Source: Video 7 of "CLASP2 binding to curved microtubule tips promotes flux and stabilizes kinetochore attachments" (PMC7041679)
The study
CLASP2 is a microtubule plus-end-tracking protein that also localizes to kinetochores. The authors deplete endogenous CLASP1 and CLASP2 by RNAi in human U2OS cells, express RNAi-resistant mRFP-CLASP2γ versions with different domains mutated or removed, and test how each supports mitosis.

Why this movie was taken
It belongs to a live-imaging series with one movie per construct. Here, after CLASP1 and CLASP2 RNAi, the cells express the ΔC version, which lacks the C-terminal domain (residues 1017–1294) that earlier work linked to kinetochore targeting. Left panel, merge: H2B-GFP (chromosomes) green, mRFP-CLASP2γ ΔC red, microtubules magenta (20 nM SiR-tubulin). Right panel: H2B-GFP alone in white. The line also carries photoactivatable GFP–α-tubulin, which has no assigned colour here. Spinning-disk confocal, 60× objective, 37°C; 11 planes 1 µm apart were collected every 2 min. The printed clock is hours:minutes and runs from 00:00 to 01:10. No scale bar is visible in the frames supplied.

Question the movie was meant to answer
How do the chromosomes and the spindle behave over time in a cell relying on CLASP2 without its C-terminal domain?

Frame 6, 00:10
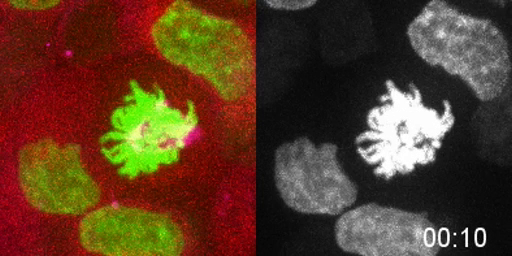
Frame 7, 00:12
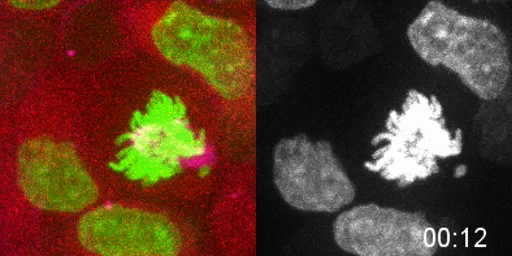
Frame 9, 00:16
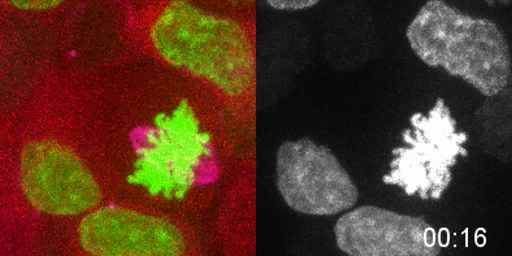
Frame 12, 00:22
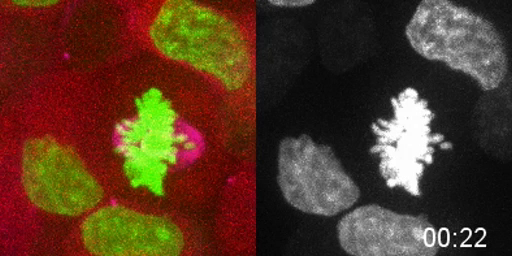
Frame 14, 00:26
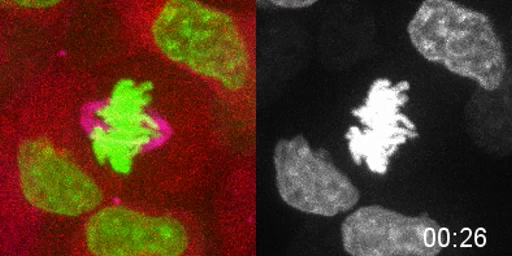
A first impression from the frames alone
The spindle swings back and forth for about two cycles, with turning points roughly 12 to 16 minutes apart. The notes treat the shifts as separate repositioning events, but over the whole movie they look like one slow oscillation. The chromosome mass moves toward the first (strong) pole's side until about 00:16, then to the opposite side by about 00:28-00:30. It returns to the first pole's side by about 00:44, moves away again by about 00:54, and starts back at 00:56-00:58. The excursion is a large fraction of the plate's length, while neighbouring nuclei move far less. Seen: the reversals. Known, to be verified in the literature: cortical dynein pulling can make human spindles oscillate, and CLASP1 with MAP4 has been implicated in keeping spindle position stable. Inference: with CLASP1 targeted by RNAi and only CLASP2 ΔC supplied, astral plus-end capture may be weak, leaving a poorly damped positioning system. Fewer than two full cycles in one cell cannot prove periodicity. The interval 00:32-00:40 is affected by focus change.

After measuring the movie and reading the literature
Dividing cell's spindle rocks back and forth
In one human cell relying on a shortened CLASP2, the division spindle slides back and forth along its length two times before the chromosomes part, a kind of rocking that the authors told reviewers they also see in control cells and other mutants.

Two things could not be tested: movement against a segmented cell edge (attempted, failed) and the source of force, since no cortical or astral marker is visible. 

What is seen, in 1 of 1 ΔC cell, is a real rocking of the spindle. The chromosomes move to one side by 00:16, to the other by 00:28, back by 00:42-00:44 and away by 00:54, just before anaphase. The swing is 0.67 of a plate length and 90% of squared step displacement lies along the pole-to-pole direction. A 27-min sine fits with R2 0.93, and 0 of 2,000 persistent random walks did as well; but this is about two cycles in one selected cell, tested after the pattern was noticed. Neighbouring nuclei do not reverse with it, and the focus loss at 00:32-00:40 does not create the turns.

The cause is open. Of six other cells in five movies, one swings as far (CLASP1/2 RNAi, no ΔC), one drifts less (2ea-3eeaa, 0.44) and four show no sustained reversal. The short mitoses give less time to see a cycle, so I compared equal 14-min windows: 0.52 plate length in ΔC and 0.43 in the RNAi cell, against 0.10-0.20 in wild-type rescue, 2ea-3eeaa, ΔC-Gcn4 and ΔC-Spc25. The mock cell gave one window, 0.39, dominated by congression. This speaks against mitotic delay as a sufficient cause, and the first swing begins before any delay. It does not establish a CLASP effect either: only 2 of 5 cells without functional full-length CLASP2 swing widely, and ΔC-Gcn4, which like ΔC fails to reach kinetochores and has equally short spindles, is quiet. With one cell per condition, cell-to-cell variation is enough.

The article does not mention the motion where I searched, and Fig. 5 shows separated stills and durations. The peer-review file does: asked about 'spindle rocking/oscillating' in Movie 6, the authors replied that it is not typical of the mutant and also occurs in control cells and other mutants, especially with delay. I saw no rocking in the two control-like cells available, so that statement rests on their word. The original Movie 6 may be this movie (inference from constructs added in revision).

The nearest other paper opened is Kif18b loss in HeLa, with an oscillatory-like random path. What remains new is only the trace of one cell. I read it as rocking of a known kind, already noticed by a reviewer, with regularity and CLASP dependence unproved.

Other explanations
1. CLASP loss weakens damping of spindle position (about 25%). For: the two large movers are both CLASP-depleted, and this holds in matched windows; Samora et al. 2011, by title, link CLASP1 and MAP4 to stable position. Against: only 2 of 5 cells lacking functional full-length CLASP2 swing widely; V3, V8 and V9 do not. V8 (ΔC-Gcn4), like ΔC, does not reach kinetochores and is quiet. One cell per condition. 
2. ΔC itself as the cause (about 5%): V1 RNAi, with no ΔC, swings as far; V8 with ΔC-Gcn4 does not. 
3. Short spindle in a roomy cell. ΔC and CLASP-RNAi spindles are short, about 7 µm (Fig. 3B). Against: ΔC-Gcn4 is as short and its cell is quiet. 
4. Long mitosis alone: 2 of 3 long cells swing widely, 0 of 4 short ones, but matched windows and the early first swing speak against it. 
5. Field drift, focus or stage artefact (<3%): neighbours do not reverse. 
6. Whole-cell movement (about 5%): outline looks steadier by eye; automatic edge test failed. 
Probabilities for 3 and 4 are included in the best explanation.

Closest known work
Nearest: PMC7041679 (opened; source), whose review history reports spindle rocking in controls and mutants; left as new are a trace, axis, amplitude and approximate period for one cell. 
PMC6028548, Kif18b (passages opened): HeLa Kif18b knockout spindles rock and move near the cortex, 'random oscillatory-like trajectory', mean 0.50 µm/min. Same kind of motion; different gene and cell line, and described as random. 
Samora et al. 2011, Nat Cell Biol, MAP4/CLASP1 and stable spindle position: not opened, not found in the open collection; known here only by its title in reference lists. 
PMC11297845 (passages opened): model of spindle oscillation from cortical forces. 
Searched inside with no oscillation passages: PMC5048754, PMC6037482, PMC4265759. PMC2911660 unavailable.

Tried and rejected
Cell-edge segmentation along rays: failed, not used for or against. Earlier trackers merged neighbouring nuclei and gave false jumps; replaced in a check, their statistics not used. Tubulin mask jumped between poles. Micrometre conversion from Fig. 5 rejected: panel crop and scaling unknown. My first version said that the rocking was exposed by mitotic delay; the matched-window test did not support that and the claim is withdrawn. Some early frames of the companions are under-segmented (V1 RNAi frame 5, V2 frame 11, V8 frame 10), which inflates rather than hides their movement.

